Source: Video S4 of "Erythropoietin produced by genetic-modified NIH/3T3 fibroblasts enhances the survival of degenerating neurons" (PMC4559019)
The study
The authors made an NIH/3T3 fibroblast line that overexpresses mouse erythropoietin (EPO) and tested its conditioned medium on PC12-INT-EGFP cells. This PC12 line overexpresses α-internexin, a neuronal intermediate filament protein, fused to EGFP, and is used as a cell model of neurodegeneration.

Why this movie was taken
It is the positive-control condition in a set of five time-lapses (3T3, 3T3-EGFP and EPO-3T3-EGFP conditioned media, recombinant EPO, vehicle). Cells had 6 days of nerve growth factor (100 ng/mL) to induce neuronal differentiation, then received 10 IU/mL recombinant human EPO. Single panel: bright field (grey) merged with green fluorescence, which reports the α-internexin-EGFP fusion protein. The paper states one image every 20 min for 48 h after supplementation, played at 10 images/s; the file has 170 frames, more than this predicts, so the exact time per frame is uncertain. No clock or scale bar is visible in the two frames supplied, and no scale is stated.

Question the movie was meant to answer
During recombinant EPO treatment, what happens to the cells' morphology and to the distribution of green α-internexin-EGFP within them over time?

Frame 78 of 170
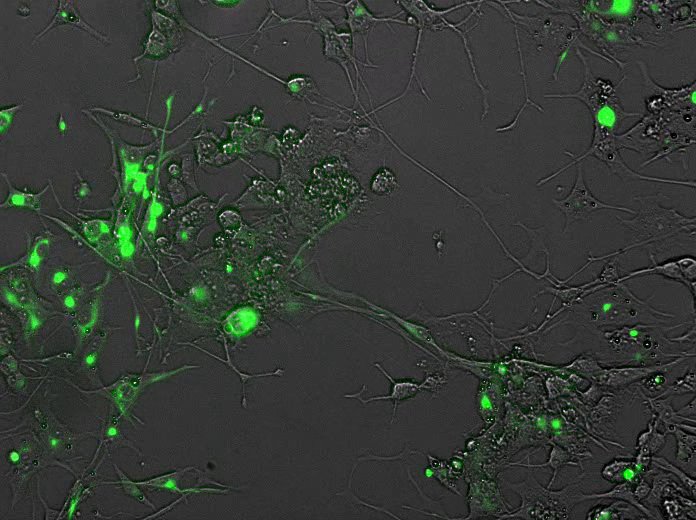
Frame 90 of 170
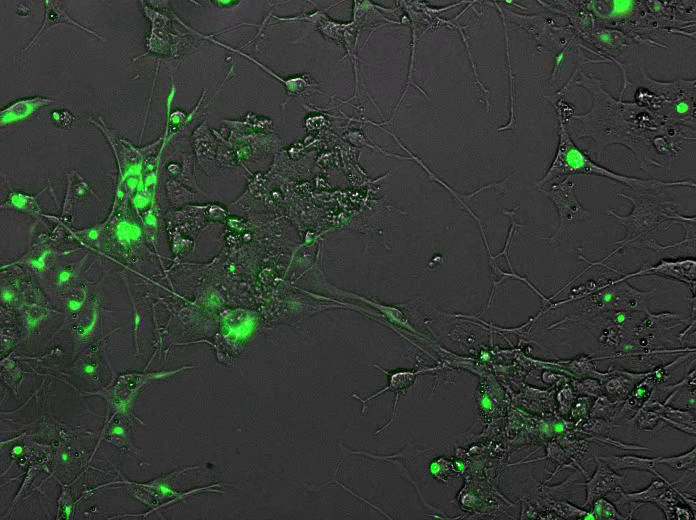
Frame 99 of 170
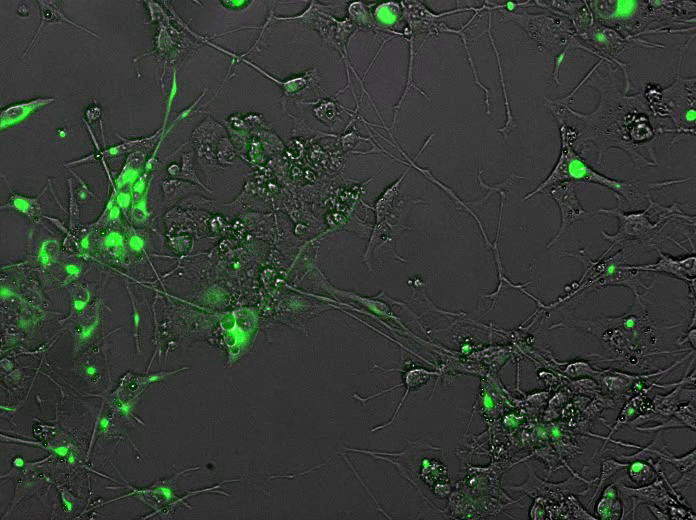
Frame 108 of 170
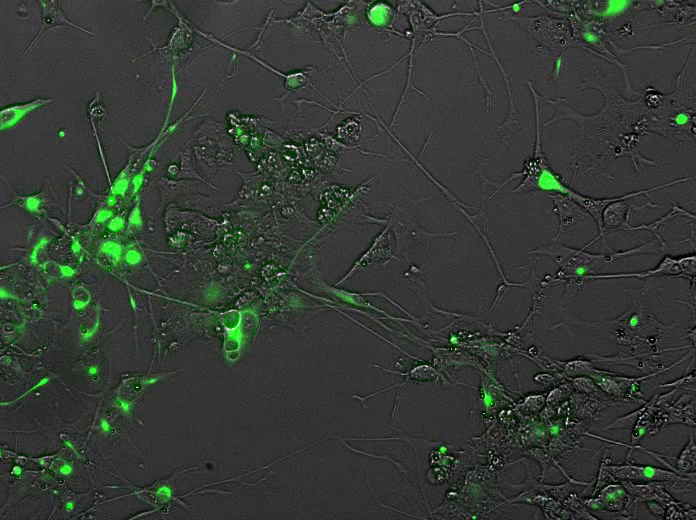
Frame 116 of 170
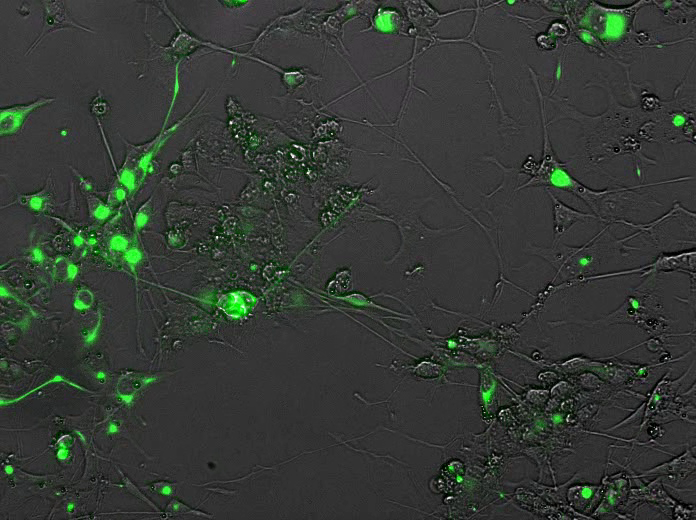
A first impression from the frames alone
Large round compartments with sharp refractile rims accumulate inside a protein-loaded cell before it collapses. Seen: a round compartment appears beside the probable nucleus by about 73-78. Several more are stacked by 97-112, with crisp bright rims and no EGFP inside, and the α-internexin-EGFP is squeezed between them. The background mentions filament accumulation and swollen mitochondria, not whole-cell vacuolation. Established: methuosis, paraptosis, blocked lysosomal fusion, macropinocytosis and entosis can all give large clear compartments. Inference: the compartments are large and round enough that one could be a swallowed non-fluorescent neighbour, because granular cells lie against this one. It could equally be fluid vacuolation from failed endolysosomal traffic.

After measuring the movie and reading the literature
Fluid-like bubbles swell inside a protein-loaded cell
One nerve-like cell packed with a fluorescent filament protein grows three clear bubbles from tiny dots before it suddenly shrinks and bursts, and one loaded cell in a control movie without added EPO inflates with bubbles too; what the bubbles are and whether they cause death is untested.

What cannot be settled comes first. There is no fluid tracer, membrane, lysosome, ER or nuclear marker and no z-stack, so the contents and origin of the compartments, and any role in death, are untested.

What is seen: one loaded cell at the lower edge of the large cluster develops three sharply rimmed round compartments. The first is a tiny dark dot at frames 64-65, earlier than first noted; the others appear at about 86-88 and 94. Two grow to about 9 px radius and one to about 5 px. The fit wobbles early and overestimates late. The filament protein is bright between them and around a separate probable nucleus. The lumens are dimmer than their surround but not free of green: 80, 62 and 24 at frame 112, against 22 over the nucleus. That residue counts against 'no EGFP inside' and leaves some room for overlap in depth.

Growth from dots in all three compartments, with no cell-sized body entering, argues against a swallowed neighbour. Intracellular fluid vacuolation fits best. Ruffle-like protrusions near the second and third compartments make macropinosomes the leading guess, though the first compartment formed before them; swollen endolysosomes or dilated ER remain possible.

Death runs in order: abrupt rounding between frames 115 and 116, a compact phase, ballooning, then about 85% loss of EGFP by frame 138. EGFP had already declined before collapse. The vacuoles may not be the cause: of two vacuolated cells only this one died within its movie, and a loaded vehicle cell burst without visible prior vacuoles.

The second case is one cell in the 3T3-medium movie, without added EPO. It fills with thin-walled compartments and its EGFP-positive outline grows, unevenly, from about 50 to 96 px equivalent diameter. No clear case was seen in the other three movies on sampled frames. Two of eight hand-picked loaded cells were vacuolated, which gives no frequency and no treatment effect; the automatic detector was too unspecific to help.

The paper's text, Figures 3 and 4 and the supplement text do not mention vacuoles as far as searched. The Fig. S3 image, which shows stills of this movie, was not seen. The nearest paper opened reviews lethal macropinocytic vacuolation, including NGF-TrkA in medulloblastoma cells; a sister PC12 line shows swollen ER and mitochondria. What remains new is narrow: two α-internexin-loaded PC12 cells with this familiar look. Dextran, LAMP1 and ER markers, scored against EGFP load with and without NGF, would test origin and cause.

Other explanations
- Swallowed neighbouring cell (entosis): under 5%. Seen: 3 of 3 compartments start at about 2.5-3.5 px radius, no cell-sized object entering, no second nucleus visible. Test needed: mixed labels or nuclear dye, cannot be run. Debris uptake into C1 is not excluded (internal texture after ~f104).
- Neighbours above/below, or gaps between lobes: about 10%. For: single focal plane, residual green in every lumen. Against: growth from dots, complete rims, movement with the cell for up to 50 frames. Test needed: confocal stack, cannot be run.
- Dilated ER/mitochondria (paraptosis-like): about 20%. For: swollen mitochondria and ER by electron microscopy in sister GFP-peripherin PC12 cells (PMC3282651). Against: few, large, round, sharply rimmed compartments.
- Swollen endolysosomes from failed traffic: about 20%; cannot be separated from macropinosomes here.
- Refractile droplets: under 3%. The S3 droplet has a bright core and looks different.
- Terminal blebs or necrotic swelling: under 5%; the first compartment precedes collapse by about 50 frames and ballooning is a later step.
ER, endolysosome and macropinosome shares are subdivisions of the vacuolation reading.

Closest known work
- Nearest opened: PMC4329815, review of death with perturbed macropinocytosis. Same: large phase-lucent vacuoles followed by death; it cites NGF acting on TrkA-expressing Daoy medulloblastoma cells (Li 2010, not opened) and methamphetamine in SH-SY5Y. Differs: no filament overload; origin shown there with tracers.
- PMC3282651 (opened by word search): GFP-peripherin PC12 after NGF, swollen mitochondria and ER, trapped autophagosomes by electron microscopy; no 'vacuol' passage returned.
- PMC3428284 (opened by word search): α-internexin/peripherin PC12 death model; no vacuole passage returned.
- PMC11542918 (opened): giant unilocular vacuoles by a macropinocytosis-like process in detached secretory epithelial cells with disrupted F-actin; resembles the S1 cell.
- PMC6169148, PMC8261248, PMC6347595: abstract openings only.
Left as new: only that two α-internexin-EGFP-loaded PC12 cells show this look live, one with hrEPO and one without.

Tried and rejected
- Automatic ring detector over all five movies: 985-1845 hits per movie, mostly granules. It found the real compartments, but even large rings only (15 S4, 7 S5, 8 S3, 22 S1, 16 S2) were mostly nuclei or cell edges in the three galleries viewed (S4, S3, S2). No frequency, or absence, rests on it; the S1 and S5 galleries were not viewed.
- Duplicate frames as the reason for 170 frames: rejected.
- Followed loaded cells without clear vacuoles: ringed S1 cell, a perinuclear EGFP ring; two S5 cells; S3 cell with a refractile droplet; two S2 cells, one angular and one round with dense EGFP inclusions.

